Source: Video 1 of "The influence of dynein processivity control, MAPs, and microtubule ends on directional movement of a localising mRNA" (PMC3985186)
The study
The authors assemble RNA-motor complexes (RNPs) by incubating hairy (h) 3'UTR RNA, held on beads, with Drosophila embryo extract, which supplies native dynein-dynactin and co-factors. The complexes are eluted and added with ATP to microtubules fixed on a coverslip, to test how cargo-bound motors behave. There are no cells in the field.

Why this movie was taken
It is a basic example from the new assay, using wild-type h RNA, with no microtubule-binding obstacle proteins described as added. Magenta is Cy3-labelled RNA; green is a stabilised microtubule made with HiLyte 647 tubulin, dim along its length, with a brighter segment marking the plus end. Colours are pseudocolours. Single panel, total internal reflection fluorescence microscopy, 186 frames at about 15 per second, 12.4 s in total. The image is 16.7 µm wide (about 105 nm per pixel). It is not stated whether the green channel was refreshed during filming.

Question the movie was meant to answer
Does an RNA complex move along the microtubule, and if so, in what manner, and what happens if it reaches an end?

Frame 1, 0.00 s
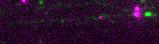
The system is a minimal transport machine rebuilt outside the cell: hairy 3'UTR RNA, carrying dynein-dynactin and co-factors captured from embryo extract, placed on a stabilised microtubule with ATP. In the embryo, dynein carries hairy transcripts toward microtubule minus ends, which concentrates them apically. From other work, Egalitarian binds the RNA's localisation signal directly, and BicD couples it to dynein-dynactin (PMC6056234). Dynein uses ATP hydrolysis to step along the tubulin lattice, while dynactin helps it stay engaged. Only the RNA and tubulin are labelled here, so any motor activity must be inferred from how the RNA moves. The polarity mark lets the experiment ask whether that movement is one-way, back-and-forth or diffusive, and whether an RNP falls off, stops or turns back at an end.

At the start, a strong RNA signal lies about 1.2 µm from the tubulin-bright plus end, with most of the faint lattice stretching away on its minus-end side. Its two lobes, spread across the filament's axis, suggest two neighbouring RNPs, perhaps only one of them bound. A weaker RNA spot sits on the filament about 5 µm from the plus end, and another lies off the track. One frame cannot tell motor-driven attachment from sticking to glass.

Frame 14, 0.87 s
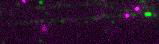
One RNP now runs toward the minus end, the direction expected of dynein. The two lobes were separate complexes: the one on the lattice barely shifts for about the first quarter second, then leaves its neighbour and covers roughly 1 µm by 0.87 s, about 1.6 µm/s once under way. Its successive positions all advance the same way along the filament, so dynein stepping on ATP is the likeliest cause, although a run this short cannot exclude diffusion along the lattice. The initial delay may reflect a motor not yet productively engaged, or tethering near the neighbour.

The neighbouring RNP stays put beside the track, probably stuck to the glass, and serves as a fixed reference showing that the field is not drifting. The weak RNA on the filament dims but stays detectable; it begins to shift toward the minus end, by about 0.4 µm, so it is probably held loosely enough to slide along the lattice. A diffuse RNA signal appears off the filament, probably a complex arriving from solution into the thin illuminated layer.

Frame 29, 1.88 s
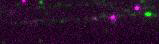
Dynein appears to be pulling the RNP in one sustained run: the complex covers a further 1.4-1.5 µm toward the minus end in 1 s, close to its earlier pace. Each successive position lies farther along the filament, with no resolvable pause or reversal. A freely diffusing complex would be expected to backtrack, so this run makes lattice diffusion much less likely. If dynein takes mostly 8-nm steps, as in other work, this speed means roughly 180 net steps per second, with dynactin and the adaptors probably helping to keep the motor engaged.

The neighbouring RNP beside the track still does not move, as expected if it lacks productive contact with the lattice. The diffuse off-track RNA is gone by 1.07 s, consistent with a brief visit from solution. The weak RNA shifts a further 0.3-0.4 µm toward the minus end by about 1.1 s, then stays within about 0.2 µm of a site 5.7 µm from the plus end, so it makes no sustained run. It now lies about 2 µm ahead of the runner.

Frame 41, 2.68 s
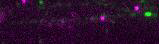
Dynein probably continues the same minus-end-directed run, carrying the RNP another 1.1 µm in 0.8 s, or about 1.4 µm/s. Every successive position is farther along the lattice, with no resolvable reversal. One interval near 2.2 s covers only about half the usual distance, but the RNP moves normally again in the next, so localisation error could explain this as well as a brief motor hesitation. The RNP is now nearly 5 µm from the plus end, a distance that strengthens the case for processive transport over diffusion.

The moving RNA dims around 2.55 s, then partly recovers. Its immobile neighbour also dims, so this is probably signal fluctuation, perhaps with some Cy3 bleaching, and gives no evidence of lost RNA.

The weak mid-filament RNA remains near its earlier site, only about 1 µm ahead. If it is really bound to the lattice, the approaching complex will soon have to pass it, stop or collect it.

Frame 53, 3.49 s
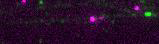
Dynein probably remains engaged as the RNP passes the weak RNA on the same filament. The runner covers another 1.0-1.1 µm toward the minus end in 0.8 s, about 1.3 µm/s on average, without resolvable reversal. Between about 2.95 and 3.22 s its pace roughly halves as the two signals close and overlap. It then recovers, which fits brief interference from a neighbouring complex, but localisation error in a merged signal could give the same result.

Before the overlap the weak RNA lies ahead of the runner; by about 3.3 s a separate weak spot lies some 0.6 µm on its plus-end side, and by 3.49 s the two are nearly 1 µm apart, while the runner occupies the weak RNA's earlier site and leaves nothing ahead of it. The simplest reading is that the runner passed the weak complex, which shifted about 0.9 µm toward the plus end, by diffusion or perhaps a push. The runner's RNA is as bright after the encounter as before, so shedding is less likely, though the moment of crossing is hidden.

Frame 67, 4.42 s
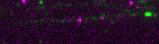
Dynein probably keeps the RNP in the same minus-end-directed run, moving it another 1.3 µm in 0.93 s, about 1.4 µm/s, with no resolvable reversal. It is now about 7 µm from the plus end. The weak RNA behind it wanders between about 4.5 and 5.4 µm from the plus end as the gap widens to over 2 µm, so it is neither towed nor following. It is most likely a loosely attached complex that the runner passed.

The runner's RNA loses more than half its brightness by 4.02 s and stays dim to about 4.3 s before partly recovering, while its former neighbour stays bright. Bobbing of the cargo in the illuminated layer or Cy3 fluctuation could explain this; release of RNA alone would not predict recovery. The run continues through the dim phase.

Between 4.36 and 4.42 s, a single frame interval, that neighbour jumps 0.8 µm obliquely away from the track, although the plus end stays fixed. This is some 12 µm/s, far faster than the runner, so it is not motor stepping: the complex probably came loose from its site and relocated by diffusion, unless another complex replaced it.

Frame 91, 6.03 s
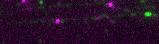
A second RNP now also appears to be under motor transport. The former neighbour advances steadily, about 2.1-2.2 µm in 1.6 s (1.3-1.4 µm/s), roughly parallel to the marked microtubule but about 1.3 µm to one side. Its sudden relocation therefore probably ended in capture by another microtubule: a dim tubulin line lies along its path, though its polarity is not established.

The first RNP continues its minus-end-directed run, covering 2.3 µm at 1.4-1.5 µm/s without resolvable reversal. It is now about 9.5 µm from the plus end, with roughly 5 µm of faint lattice ahead. Matching speeds suggest the same motor, probably dynein, drives both. The runner's RNA nearly vanishes around 4.7-4.8 s but is bright again by 5.23 s, so the dimming was not lasting RNA loss.

The weak RNA left behind keeps within about 0.1-0.2 µm of a site 4.9 µm from the plus end until about 5.6 s, then shifts some 0.5 µm toward the minus end. It remains on the lattice, but a slow shift after a second at rest looks like sliding by a loosely held complex rather than a dynein run.

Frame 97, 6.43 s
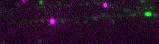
Both RNPs remain under what is most likely dynein-driven transport, with neither showing a resolvable pause or reversal. The first covers another 0.6 µm toward the minus end in 0.4 s, about 1.4-1.5 µm/s, and is now roughly 10 µm from the plus end with about 4.5 µm of faint lattice ahead. The second advances about 0.5 µm in the same direction, near 1.3 µm/s. An RNA at the edge of the field and the plus end both stay fixed, so drift cannot explain this shared motion.

Each moving RNP varies a little in brightness, the first at 6.10 s and the second at 6.23 s, but these dips are small and lie within ordinary frame-to-frame variation, so they say nothing firm about the cargo. Movement continues through them.

The weak RNA is still on the lattice, 5.1-5.6 µm from the plus end, and makes no sustained run while both RNPs move.

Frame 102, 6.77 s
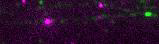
Dynein most likely keeps driving the first RNP toward the minus end, moving it about 0.5 µm in 0.34 s (1.4 µm/s) without a resolvable reversal. The last two advances look shorter than the earlier ones, but the difference is within localisation error and is not evidence of slowing. The RNP is now about 10.5 µm from the plus end. The second RNP covers a similar distance at a similar speed, while the edge RNA and the plus end stay fixed, so both complexes probably use the same kind of motor.

The first RNP's RNA stays bright throughout this interval, further evidence that its earlier fading did not reflect progressive cargo loss. Weak RNA is visible again about 5 µm from the plus end, supporting a complex still held on the lattice without sustained transport. Off the track, a diffuse RNA signal appears only at 6.64 s, probably a brief visitor from solution. Another faint RNA appears by 6.77 s, too new to judge whether it has bound.

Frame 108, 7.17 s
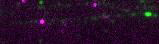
Dynein most likely keeps stepping without interruption, carrying the first RNP another 0.6 µm toward the minus end in 0.4 s, about 1.4-1.5 µm/s. Its advances average near 0.1 µm per frame, so the slightly shorter ones noted before were not the start of slowing. The RNP is now about 11 µm from the plus end, with roughly 3.5 µm of faint lattice ahead. The second RNP moves at a similar or slightly higher pace, again favouring a shared motor type.

The weak RNA left behind behaves differently: it shifts about 0.7 µm toward the plus end, some 0.4 µm of it by 6.90 s. Having earlier moved the other way, it is probably diffusing along the lattice without productive dynein stepping, although brief plus-end-directed motor activity could look the same.

The faint off-track RNA is gone by 6.84 s, so it did not bind stably.

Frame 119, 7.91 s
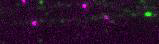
Dynein probably still carries the first RNP toward the minus end, but less quickly: the complex covers about 0.8 µm in 0.74 s, averaging 1.1 µm/s against its earlier 1.4-1.5. The shortfall falls mainly between about 7.5 and 7.8 s, and there is no resolvable reversal. A motor hesitation or a local lattice defect could cause this; the difference over the whole interval is larger than localisation error. The RNP is now about 12 µm from the plus end, with roughly 2.5 µm of faint lattice ahead, so this is not an end effect.

The second RNP keeps about 1.4-1.5 µm/s, so the slowing is specific to the first complex rather than a shared change in ATP or conditions.

The weak RNA left behind fluctuates by only about 0.2 µm around a site 4.4-4.5 µm from the plus end and shows no net progress. This weakens plus-end-directed motor activity as the cause of its earlier shift and favours loosely held RNA without productive stepping.

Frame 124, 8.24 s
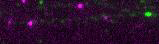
Dynein probably still drives the first RNP toward the minus end, but its slower phase continues. The complex covers about 0.4 µm in 0.33 s (1.1-1.2 µm/s), below its earlier 1.4-1.5, advancing in every frame without reversal. The motor has therefore not failed, yet a slowdown lasting most of a second is too long for localisation error; a change in how the motor engages or a rough patch of lattice could explain it. The RNP is now about 12.4 µm from the plus end, with roughly 2 µm of faint lattice left, so its response to the minus end remains untested. The second RNP keeps about 1.4 µm/s.

A faint RNA signal appears at 8.24 s about 2 µm ahead of the first RNP, roughly in line with its path. It could be a complex landing near the minus end or a brief visitor from solution; one frame cannot tell.

The weak RNA left behind seems to shift about 0.4 µm toward the minus end at 8.18 s, but is almost back by 8.24 s. That fits loose, non-productive binding or poor localisation of a dim signal, rather than a processive run.

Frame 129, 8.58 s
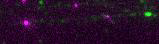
Dynein most likely keeps carrying the first RNP toward the minus end and regains most of its pace, moving it another 0.45 µm in 0.34 s (1.3-1.4 µm/s), with progress in every frame and no reversal. The preceding slowdown was therefore temporary. The RNP is now almost 13 µm from the plus end, with nearly 2 µm of very faint lattice ahead, and its continued travel shows no end effect.

The faint RNA ahead of it at 8.24 s is gone by 8.31 s, so it was not a stable landing near the minus end. A diffuse RNA signal then appears beside the first RNP for one frame only, probably the same or another complex diffusing through.

The second RNP keeps a similar speed although its RNA dims from 8.31 s onward, so it remains engaged; bobbing or partial Cy3 bleaching could explain the loss. The weak RNA stays about 4.3 µm from the plus end, still without transport.

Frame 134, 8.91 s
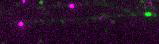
Dynein most likely still carries the first RNP toward the minus end, moving it about 0.55 µm in 0.33 s (1.6-1.7 µm/s) without reversal. One short advance at 8.78 s, when the RNA signal is broadened, is followed by two longer ones, so localisation error could account for the uneven pace. The RNP is now about 13.4 µm from the plus end and shows no end effect.

The second RNP covers about 0.45 µm in the same direction. Its RNA regains its brightness as it goes, so reversible fluctuation, such as bobbing of the cargo, explains its earlier dimming better than bleaching.

The weak RNA now shifts about 0.7 µm toward the minus end, mostly after 8.71 s. This could be the start of dynein-driven transport, but it has made a shift of similar size toward the plus end, so diffusion along the lattice explains it at least as well. A fainter spot that seems to stay behind is a fixed tubulin feature beside the track, not a second complex.

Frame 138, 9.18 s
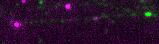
Dynein most likely continues to carry the first RNP, which covers 0.4-0.45 µm in 0.27 s (1.6-1.7 µm/s), advancing in every frame to nearly 14 µm from the plus end with no end effect. The second RNP keeps nearly its earlier pace in the same direction.

The weak RNA continues its shift, advancing another 0.5 µm toward the minus end to about 5.5 µm from the plus end. It has now covered some 1.2 µm in 0.6 s, near 2 µm/s, with no clear reversal, although it is very faint at 9.12 s. Taken alone, this could be a motor switching briefly from non-productive binding to stepping. The same complex has, however, made a comparable excursion toward the plus end and returned to sites it occupied before, and its spread along the lattice grows with time as diffusion predicts. A diffusive hop is therefore at least as likely, and a third transported complex is not established.

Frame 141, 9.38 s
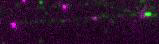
Dynein most likely still carries the first RNP, which advances in every frame and covers about 0.3 µm in 0.2 s (1.5-1.7 µm/s), reaching about 14 µm from the plus end without an end effect. The second RNP covers almost 0.4 µm, which is slightly fast, but localisation error matters over so short an interval.

The weak RNA does not go on to a sustained run. It stays within about 0.25 µm of a site some 5.5-5.7 µm from the plus end. A dynein-driven complex moving at the speed of the other two would have covered about 0.3 µm in this time, so one short interval cannot exclude a stalled motor burst, but a diffusive hop by loosely bound RNA fits best with its back-and-forth history.

At 9.38 s a diffuse RNA signal appears against the plus end, probably a complex arriving from solution; one frame cannot show whether it has bound.

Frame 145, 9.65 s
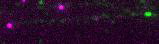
Dynein most likely still carries the first RNP toward the minus end: it covers about 0.4 µm in 0.27 s (1.5-1.6 µm/s) and is now roughly 14.6 µm from the plus end. It barely advances in the first frame, then makes up the distance at full pace, so localisation error explains this better than a true pause. The faint lattice can be followed only a short way farther, to about 14.7 µm, so the minus end is probably close.

The second RNP covers about 0.35 µm, mostly in the first two frames, and almost stalls in the last two. Its motor may be hesitating or meeting a lattice obstacle, but the change is near localisation error.

The weak RNA fluctuates by about 0.2 µm around its site and is faint by 9.65 s. Its lack of net progress further weakens sustained dynein stepping and favours loose binding after a hop or brief motor burst. The RNA at the plus end is gone by 9.45 s, so it did not bind stably.

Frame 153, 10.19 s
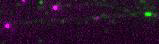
The first RNP has stopped making progress, its first clear halt since the run began. It advances another 0.2-0.25 µm toward the minus end by about 9.85 s, then stays within less than 0.1 µm of one site, about 14.8 µm from the plus end, through 10.19 s. At its earlier pace it would have covered roughly 0.5 µm in that time, so this is more than localisation error. Its RNA stays bright, so the complex remains attached. The tubulin signal of this microtubule, averaged over the preceding seconds, also fades out within about 0.2 µm of the halt site, so dynein has probably reached the minus end and held on there. The lattice is too faint there to fix its end exactly, and a long pause or a lattice defect could look the same.

The second RNP covers about 0.6 µm (1.1 µm/s), unevenly, and its RNA is briefly broadened at 9.85 s. Its continued travel rules out general ATP exhaustion and shows that its near-stall was temporary. The weak RNA stays about 5.4 µm from the plus end, still not transported.

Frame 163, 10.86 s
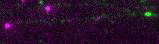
The first RNP remains held at its halt site, with its motor probably attached but no longer making net progress. It has now stayed within about 0.1 µm of one place, 14.8 µm from the plus end, for about 1 s; at its earlier pace it would already have left the field. Its RNA stays bright, and it neither detaches, reverses nor slides back. Because the averaged tubulin signal fades out at about the same place, this favours dynein-dynactin gripping the lattice at the minus end; hairy RNPs reconstituted from purified dynein, dynactin and adaptors also accumulate at minus ends (PMC6056234). A lattice defect or sticking to glass remains possible because the end cannot be located exactly.

The second RNP covers about 0.8 µm in 0.67 s (1.2 µm/s), so motor activity and ATP persist.

The weak RNA shifts about 0.3 µm toward the minus end by 10.39 s and is back by 10.86 s, fitting loose, diffusive binding. A fainter RNA signal about 8 µm from the plus end at 10.86 s is too new to interpret.

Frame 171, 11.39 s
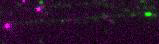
The first RNP is still held where it halted, with dynein probably gripping the lattice without net progress. It has kept within about 0.1 µm of one site, 14.8 µm from the plus end, for about 1.5 s, and its RNA stays bright. It neither falls off nor turns back, which further favours retention at a minus end over a brief pause, although a lattice defect or sticking to glass remains possible.

The second RNP speeds up, covering almost 1 µm in 0.53 s (about 1.8 µm/s, against 1.2 before) without reversal. Its earlier slowing was therefore temporary, and ATP and motor activity persist. Its RNA dims around 11.2-11.3 s and recovers as it moves, so cargo is not progressively lost.

The weak RNA slides about 0.7 µm toward the plus end, from 5.2 to 4.5 µm from it. It thereby undoes its last excursion toward the minus end, as expected of a complex diffusing along the lattice and not of one stepping on dynein. The faint RNA about 8 µm out did not bind stably.

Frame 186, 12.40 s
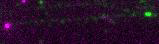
The first RNP stays at its halt site to the end of the movie. Dynein probably grips the lattice there without net progress: the complex has kept within about 0.1 µm of one place for roughly 2.5 s, neither detaching nor turning back. This fits retention at a minus end, because this microtubule's averaged tubulin signal also fades out within about 0.2 µm of that site, but a lattice defect or sticking to glass remains possible.

The second RNP keeps advancing while its RNA fades, covering about 1 µm by 12.06 s (1.4 µm/s), so its motor probably stayed engaged through most of the loss. The RNA is barely detectable at 12.20 s and absent at 12.40 s. Unlike earlier dips, this one does not recover before filming ends. Cy3 bleaching, RNA loss or movement out of the illuminated layer could explain it; sudden detachment explains the gradual fade less well.

The weak RNA wanders from 4.5 to 4.0 µm from the plus end by about 12.0 s and back to about 4.6 µm, again loose diffusion along the lattice with no run in either direction.

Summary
Dynein-dynactin from embryo extract probably links hairy RNA to the microtubule and turns ATP hydrolysis into minus-end-directed stepping; only RNA and tubulin are visible, so the motor is inferred. One RNP leaves its neighbour near the plus end after about 0.25 s and travels some 13.5 µm by 9.85 s, averaging 1.4 µm/s. Its pace dips (around 3 s, and to about 1.1-1.2 µm/s from 7.3 to 8.3 s), but it makes no resolvable reversal. It then holds one site, about 14.8 µm from the plus end, to 12.40 s.

The neighbour stays still until 4.36 s, relocates by 0.8 µm within one frame, too fast for motor stepping, then runs in the same direction at a similar speed along another, dim microtubule. Its RNA fades from view by 12.40 s. A weaker complex wanders back and forth over about 2 µm of the first microtubule, 4-6 µm from the plus end. Its mean squared displacement grows linearly with time (about 0.17 µm²/s), as expected of diffusion. These behaviours suggest that binding the lattice is not enough: the motor must also be productively engaged.

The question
Yes: an RNA complex moves along the microtubule, and the movie shows this clearly. Comparing 0.00, 4.42, 7.91 and 9.38 s, the first RNP goes steadily away from the marked plus end, while the plus end and the RNA at the edge of the field stay fixed. The motion is processive and one-way, with no resolvable reversal, which argues strongly against diffusion. The manner is not the same for all complexes: the weak one diffuses on the same track.

What happens at an end is answered in part. From 9.85 to 12.40 s the RNP stays attached without turning back, as expected if dynein holds on at a minus end. Tubulin averaged over many frames fades out within about 0.2 µm of the halt site, which supports this, but the lattice is faint there and compression limits precision, so a lattice defect or sticking to glass remains possible. Hairy RNPs in a purified assay also accumulate at minus ends (PMC6056234). One event here cannot establish a rule.

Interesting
1. A loosely bound RNA diffuses while others run. It may lack dynactin or an adaptor, or carry an inactive motor. I am fairly sure it is not processively transported, less sure it is always one complex. Both processive and diffusive hairy RNPs are known from a purified assay (PMC6056234). Labelling dynein, dynactin and BicD alongside RNA would show what it lacks.

2. The runner passes this weak RNA at about 3.0-3.3 s, slowing briefly, and the weak RNA ends about 0.9 µm nearer the plus end. Dynein might sidestep between protofilaments or push a weak binder aside, but the weak complex makes similar shifts later with no runner near it, so no push is needed. The signals merge during the crossing. Two RNA colours and faster, sub-pixel tracking would test it.

3. The neighbouring RNP waits 4.4 s, jumps, then begins a sustained run. This looks more like release and capture by a second microtubule than late motor activation in place. The run is clear; its cause is not, and replacement by another complex is possible. Brighter, polarity-marked tubulin and many start times, with and without dynein inhibition, would help separate these.

